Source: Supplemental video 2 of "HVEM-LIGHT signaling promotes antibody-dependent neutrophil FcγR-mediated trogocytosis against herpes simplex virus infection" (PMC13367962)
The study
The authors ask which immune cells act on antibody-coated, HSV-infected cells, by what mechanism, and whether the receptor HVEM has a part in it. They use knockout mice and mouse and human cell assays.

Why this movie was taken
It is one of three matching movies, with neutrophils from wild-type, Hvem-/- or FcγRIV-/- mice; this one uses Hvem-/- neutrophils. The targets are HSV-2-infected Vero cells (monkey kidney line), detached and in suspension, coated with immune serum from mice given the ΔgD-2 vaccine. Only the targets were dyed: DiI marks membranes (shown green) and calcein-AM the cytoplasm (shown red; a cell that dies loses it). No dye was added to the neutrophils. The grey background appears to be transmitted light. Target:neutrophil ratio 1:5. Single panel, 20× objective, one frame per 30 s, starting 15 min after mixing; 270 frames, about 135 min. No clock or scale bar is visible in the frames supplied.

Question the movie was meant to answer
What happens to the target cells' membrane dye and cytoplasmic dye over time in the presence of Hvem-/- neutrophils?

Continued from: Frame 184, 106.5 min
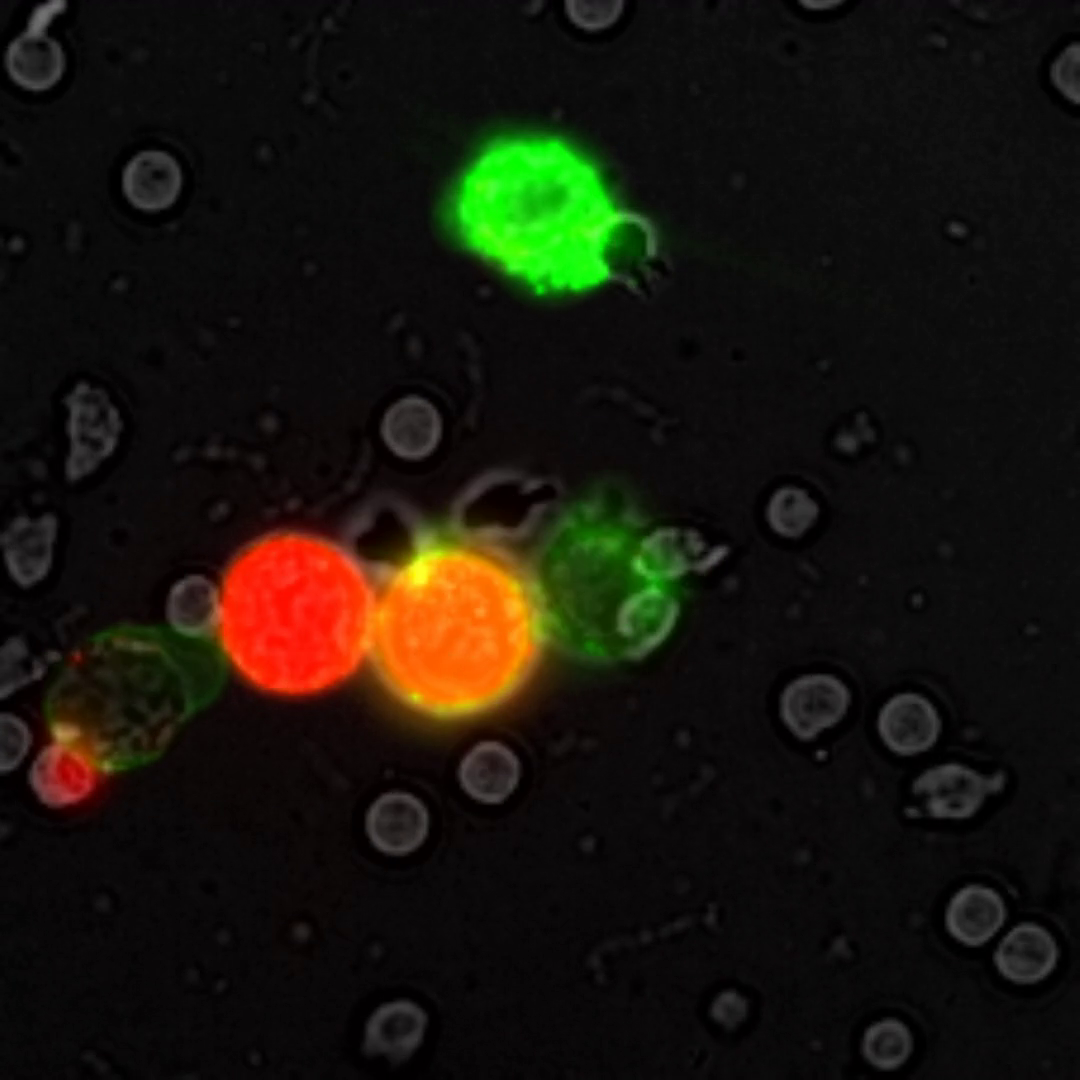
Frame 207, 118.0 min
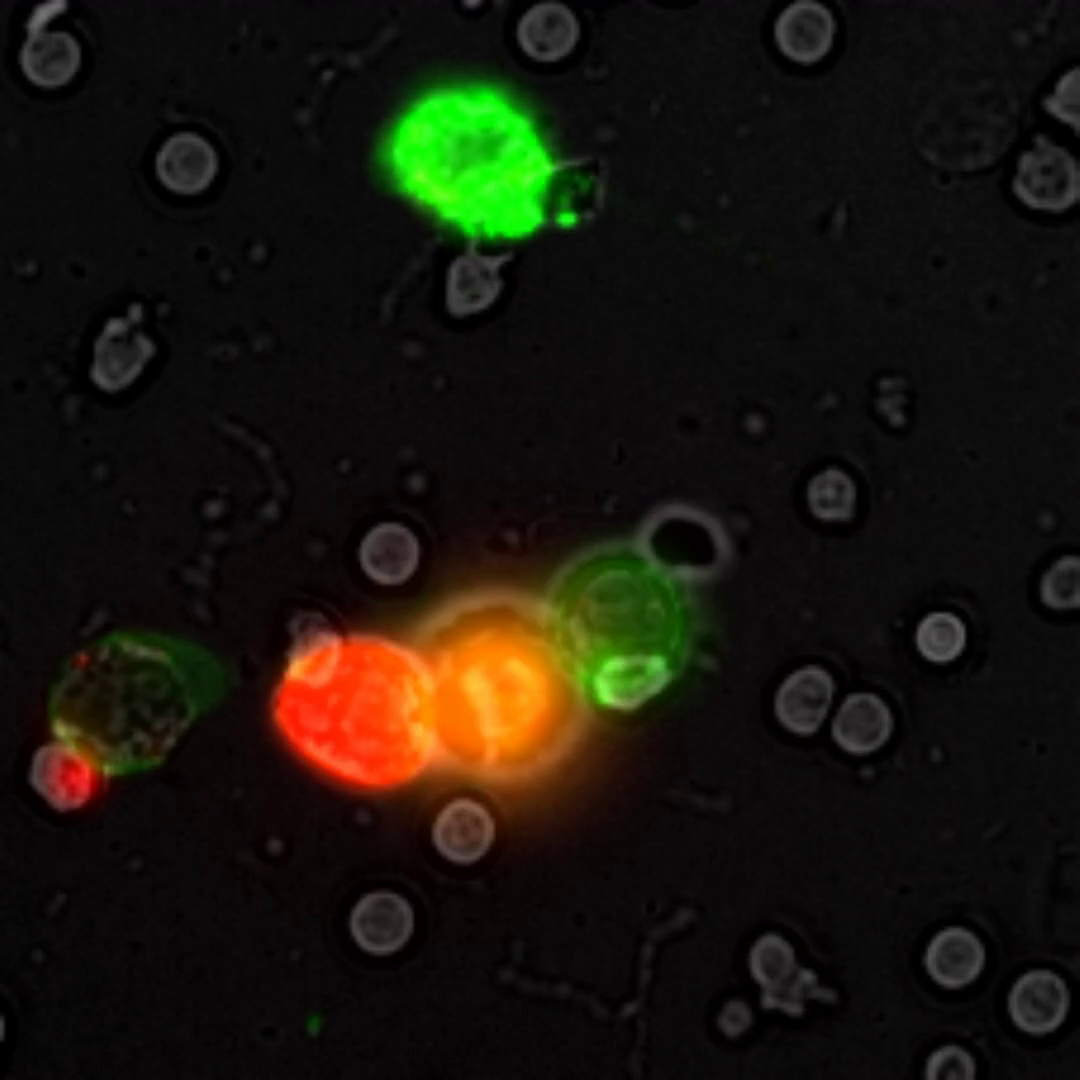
Neutrophils lacking HVEM now pull membrane out of two targets at once. On the double-labelled target, a DiI-rich cone stands at the margin between its two neutrophils from 107 min, through much of the interval to about 115.5. It keeps its place at the contact while they remodel, so drawn-out membrane now fits better than a patch turning into view. At 113 to 114 min small DiI specks lie in small cells there, beyond the target's rim, where overlap cannot explain them. They are faint, but they suggest that these neutrophils may be nibbling this target while its calcein is still full. By 116.5 min a dark-centred neutrophil abuts an intense DiI spot on its rim.

On the weakly filled target, the lower neutrophil stretches away and a DiI-rich cone joins the two from 113 min, while the earlier DiI protrusion is still visible elsewhere. By 118 concentrated DiI lies within a flattened small cell's outline, but overlap prevents calling it uptake.

The linked targets shift abruptly at 117 min. The double-labelled target gains a broad halo and goes out of focus, and both bright targets keep strong calcein. The cell on the calcein-only target moves around its margin, making a neutrophil likely.

At the DiI-rich mass, a small DiI spot persists at its neutrophil from 110.5 to 118 min, either a nibbled fragment or shed membrane. A second, undyed neutrophil arrives below the mass by 118.

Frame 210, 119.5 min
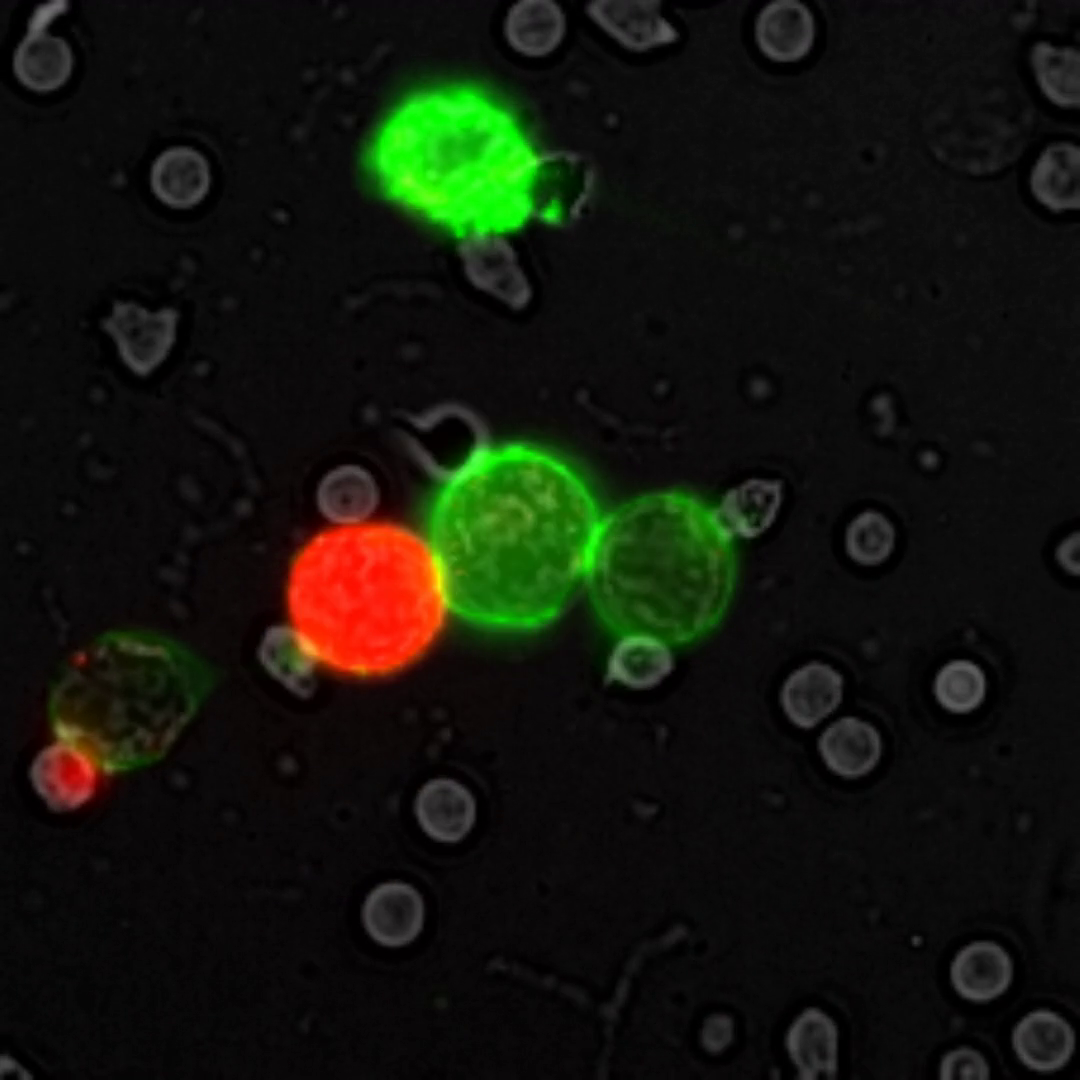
The double-labelled target loses its barrier abruptly: its strong calcein disappears between 118 and 118.5 min while its DiI-labelled membrane remains. At 119.5 it is back in focus with a sharp, round rim and still no evident calcein, so defocus cannot explain the loss, and the calcein-only neighbour stays filled. Escape within 30 seconds suggests sudden membrane permeabilisation, unlike the slow leak of the weakly filled target.

This ends my earlier conclusion that sustained contact causes no breach. Neutrophils lacking HVEM had held this target for long periods, a DiI-rich cone stood at their contact and DiI specks lay among them minutes before, and one with a dark centre sits at its margin at 119.5. In other systems, nibbling of antibody-coated cells by neutrophils ends in lytic death, thought to involve integrin-borne mechanical force (PMC9319280), so such trogoptosis is plausible here without neutrophil HVEM. The target was out of focus from 117 to 119 min, however, so what its neutrophils did at the moment of rupture is not visible, and death from infection or mechanical damage remains possible.

The case for membrane uptake also strengthens. A small cell on the weakly filled target keeps DiI around its outline where it now projects past the rim, and a neutrophil on the calcein-only target holds a DiI spot, although local target patches could contribute to both.

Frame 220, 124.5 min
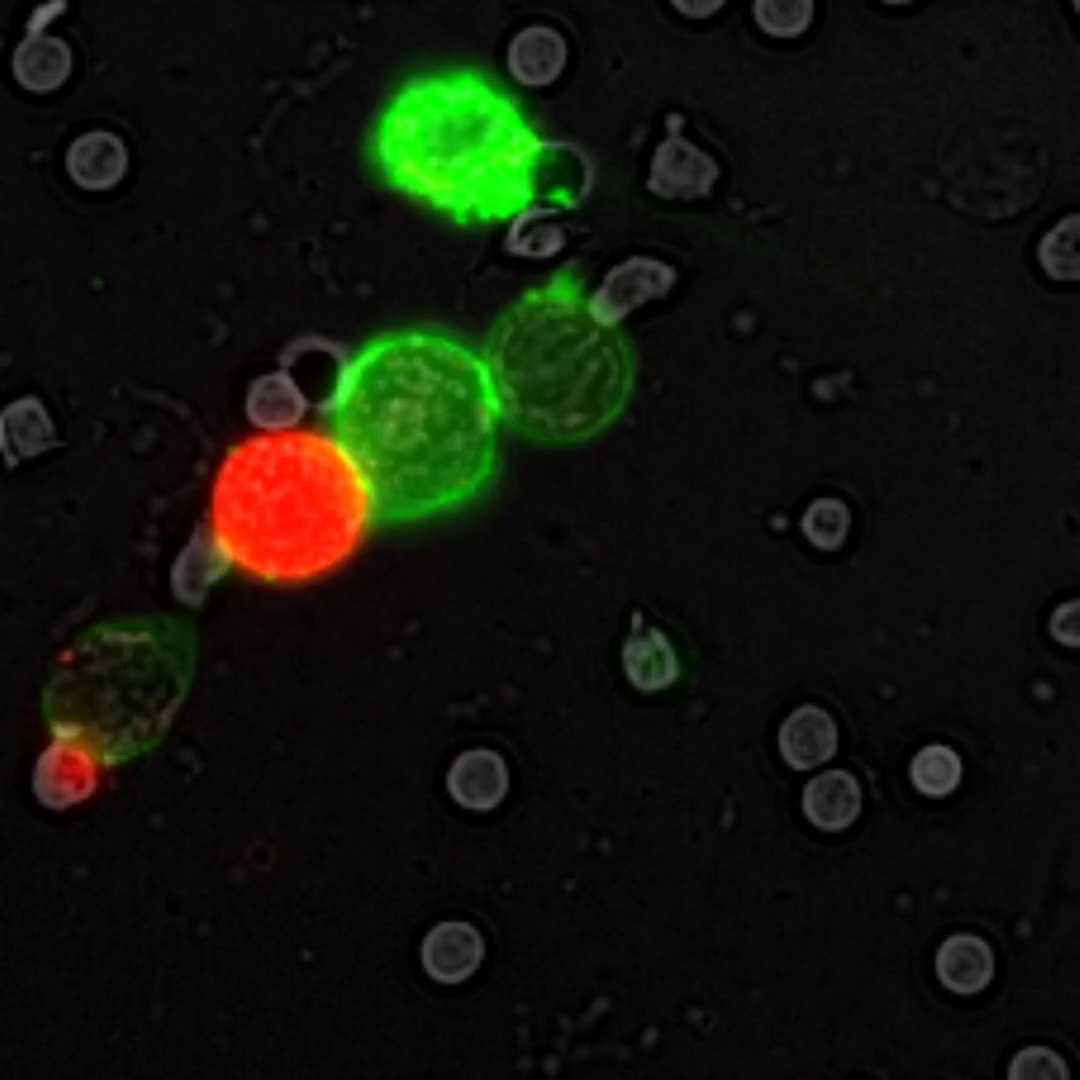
A neutrophil lacking HVEM now leaves a target carrying its membrane dye, the clearest evidence so far for trogocytosis. The lower small cell on the formerly weakly filled target parts from it by about 122 min and stays put as the targets move off. Once alone it keeps its DiI, first around its outline, then gathered at one side at 123.5, and patchily across its body at 124.5, when it has a narrow process. Target overlap, which undid my earlier candidates, cannot explain this. Nearby free cells remain undyed, which argues against general dye leakage, though a fragment stuck to the surface rather than ingested is possible. The donor already lacked evident calcein, so this uptake does not show that nibbling killed it. It stays round, with a DiI-rich protrusion beside another, mostly undyed neutrophil.

The double-labelled target never regains its calcein, confirming lasting permeabilisation, and one side flattens while its DiI envelope persists. Its dark-centred neutrophil stays attached. The calcein-only neighbour remains intact despite its own neutrophil.

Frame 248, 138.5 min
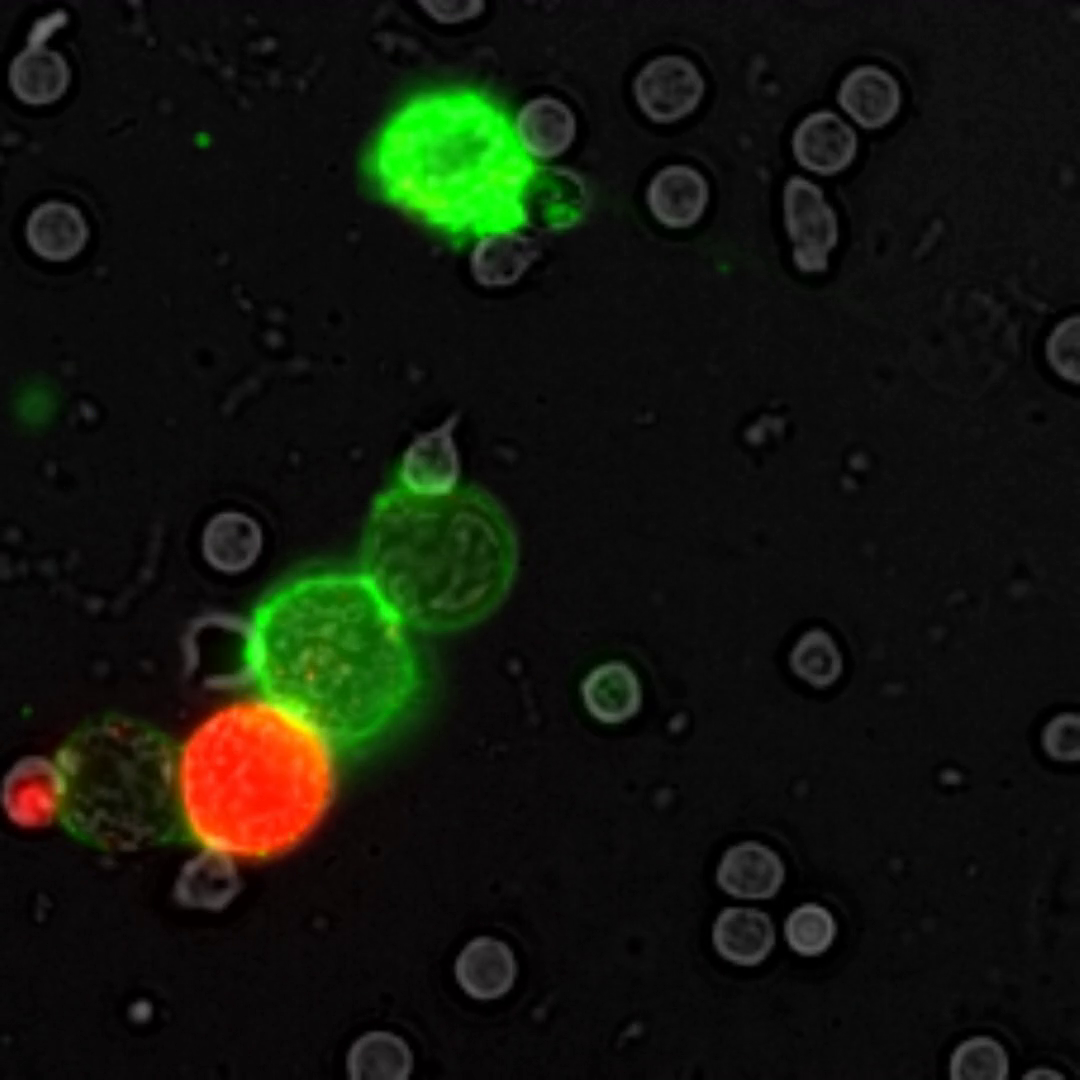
The neutrophil lacking HVEM that left its target keeps the DiI it carried away for another 14 minutes, while free neutrophils around it stay undyed, strengthening the case for trogocytosis. DiI gathers at one end as it elongates at 127 min, then lies in patches around and within its rounded outline by 138.5. That fits acquired membrane being redistributed and perhaps internalised, though a surface-bound fragment remains possible.

A second case appears on the permeabilised target. The dark-centred neutrophil at its margin shows compact DiI spots inside its outline, clearest at 134.5 and 138 min and separated from the target's rim. Membrane fragments within the neutrophil would look like this, and the spots vanish and return with focus. Whether they were taken before or after the target lost its calcein cannot be told.

The calcein-only target stays filled while a neutrophil crosses its margin and ruffles there. At 131.5 min the upper two targets briefly lift out of focus and one target itself looks dark-centred, favouring focus over swelling for the hollow neutrophils.

By 138.5 min, a tailed neutrophil sits over the former DiI-rich protrusion with DiI near its base, and the neutrophil on the DiI-rich mass contains several DiI spots; target overlap remains possible in both. At the misshapen target, the calcein-bright fragment lies now over, now beside its attached cell, leaving engulfment unresolved.

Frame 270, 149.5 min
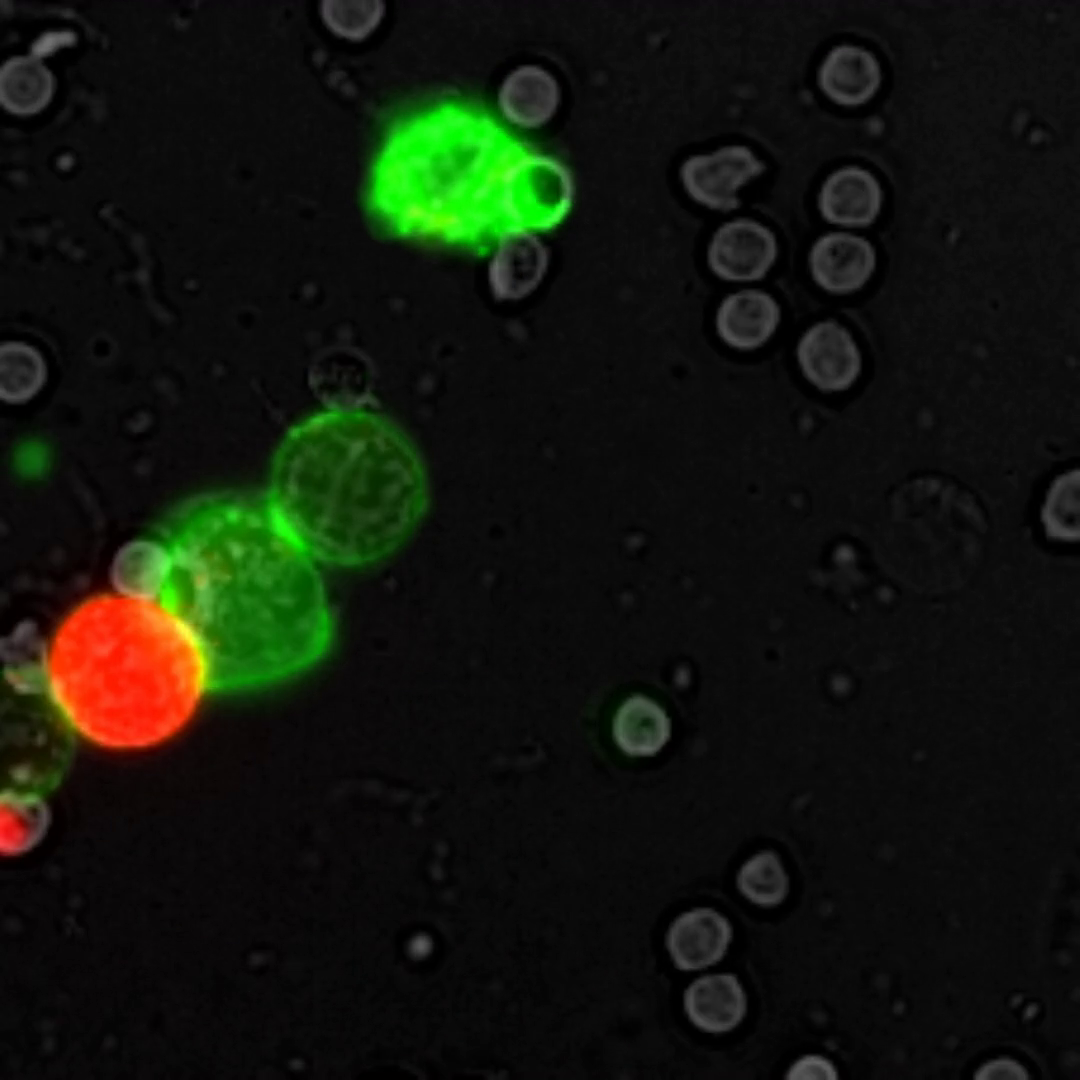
Neutrophils lacking HVEM can keep acquired target membrane and stay active. The one that left its target elongates at 140.5 min, ruffles through 147.5 and rounds up by 149.5, still carrying DiI more than 25 minutes after separation while other free cells remain undyed. That is the movie's firmest support for HVEM-independent trogocytosis.

The other candidate weakens: the tailed neutrophil on the donor target rounds up by 142 min with its projecting body largely undyed, so its basal DiI was probably overlap. By 149.5 it is faint and granular while the target beside it is sharp, so it may be dying, though a focus difference is possible. At the DiI-rich mass, a cell-sized outline becomes ringed by intense DiI between 147.5 and 149.5 min, either a neutrophil coated in membrane or a target bleb.

The calcein-only target remains filled despite neutrophils working around it, while the permeabilised target keeps its DiI envelope without regaining calcein. That second target comes closest to a single sequence of nibbling and lysis, with a drawn-out cone and DiI specks before the loss and DiI spots in its neutrophil after it. The link is still inferred, because the clearest membrane carrier came from a different target that had leaked slowly long before.

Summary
Antibody on HSV-infected Vero cells should engage neutrophil Fcγ receptors, allowing adhesion, membrane uptake (trogocytosis) and sometimes target lysis. The movie shows that neutrophils lacking HVEM can still polarise, crawl and engage coated targets. Through about 60 min, contacts with intact targets were mostly brief probing, with longer holds on damaged material. The weakly calcein-filled target leaked slowly from the start and had lost about three quarters of its calcein by about 60 min, before a neutrophil settled on it from about 66 min. Several apparent uptakes there proved to be overlap as it turned, but one neutrophil parted from it by about 122 min and kept DiI through 149.5. On the double-labelled target, a DiI-rich cone stood between its attached neutrophils from about 107 to 115.5 min, with faint DiI specks in small cells there at 113 to 114. It then lost its calcein abruptly between 118 and 118.5 min while its DiI envelope persisted. The calcein-only target stayed filled throughout. The misshapen target was already depleted at 15 min, and the DiI-rich mass was probably already dead when it arrived by 34 min.

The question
Membrane dye: targets mostly keep it. One neutrophil clearly carries DiI away, from about 122 to 149.5 min, and another on the double-labelled target holds small DiI spots at 134.5 and 138, though surface-bound fragments are possible. Cytoplasmic dye: of the two initially bright targets, one empties at 118 to 118.5 min and the other remains filled at 149.5. Thus membrane transfer and permeabilisation can each occur with neutrophils lacking HVEM, and on the double-labelled target they may be one sequence, but the link is inferred.

The matching movies place this between two extremes. With wild-type neutrophils, a bright double-labelled target empties between 38.5 and 39 min, and a neutrophil on it is strongly DiI-loaded within minutes. With FcγRIV-/- neutrophils, two bright targets stay full to the end and neutrophils resting on them look undyed. The authors describe uptake as impaired without HVEM and absent without FcγRIV. Later lysis and sparse uptake here fit that, but one or two bright targets per movie cannot establish a difference in rate.

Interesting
The double-labelled target's calcein vanished within 30 seconds, just after an abrupt shift, while its membrane envelope survived; the wild-type movie's target emptied just as fast. I am confident of the speed, but not the cause: a neutrophil-torn wound, pores or mechanical rupture could fit, and the target was out of focus. If HVEM affects the time taken to reach rupture rather than rupture itself, many targets timed from first contact to calcein loss, with propidium iodide, would show it.

The clearest membrane donor had leaked slowly and was nearly empty long before the neutrophil left with DiI. Permeabilised targets may be easier to nibble, or uptake may be hidden on the calcein-only target, which has little DiI. This is tentative; pre-lysed versus intact targets with dual membrane labels could test it.

A small cell that looked round and resting at 33 to 37 min elongated onto the misshapen target's rim at 37.5. It then carried a calcein spot, clearly apart from a second calcein-bright fragment at 72.5 to 81.5 min. It is probably a neutrophil that engulfed a sealed piece; confocal stacks with a phagosome marker could tell this from surface attachment.

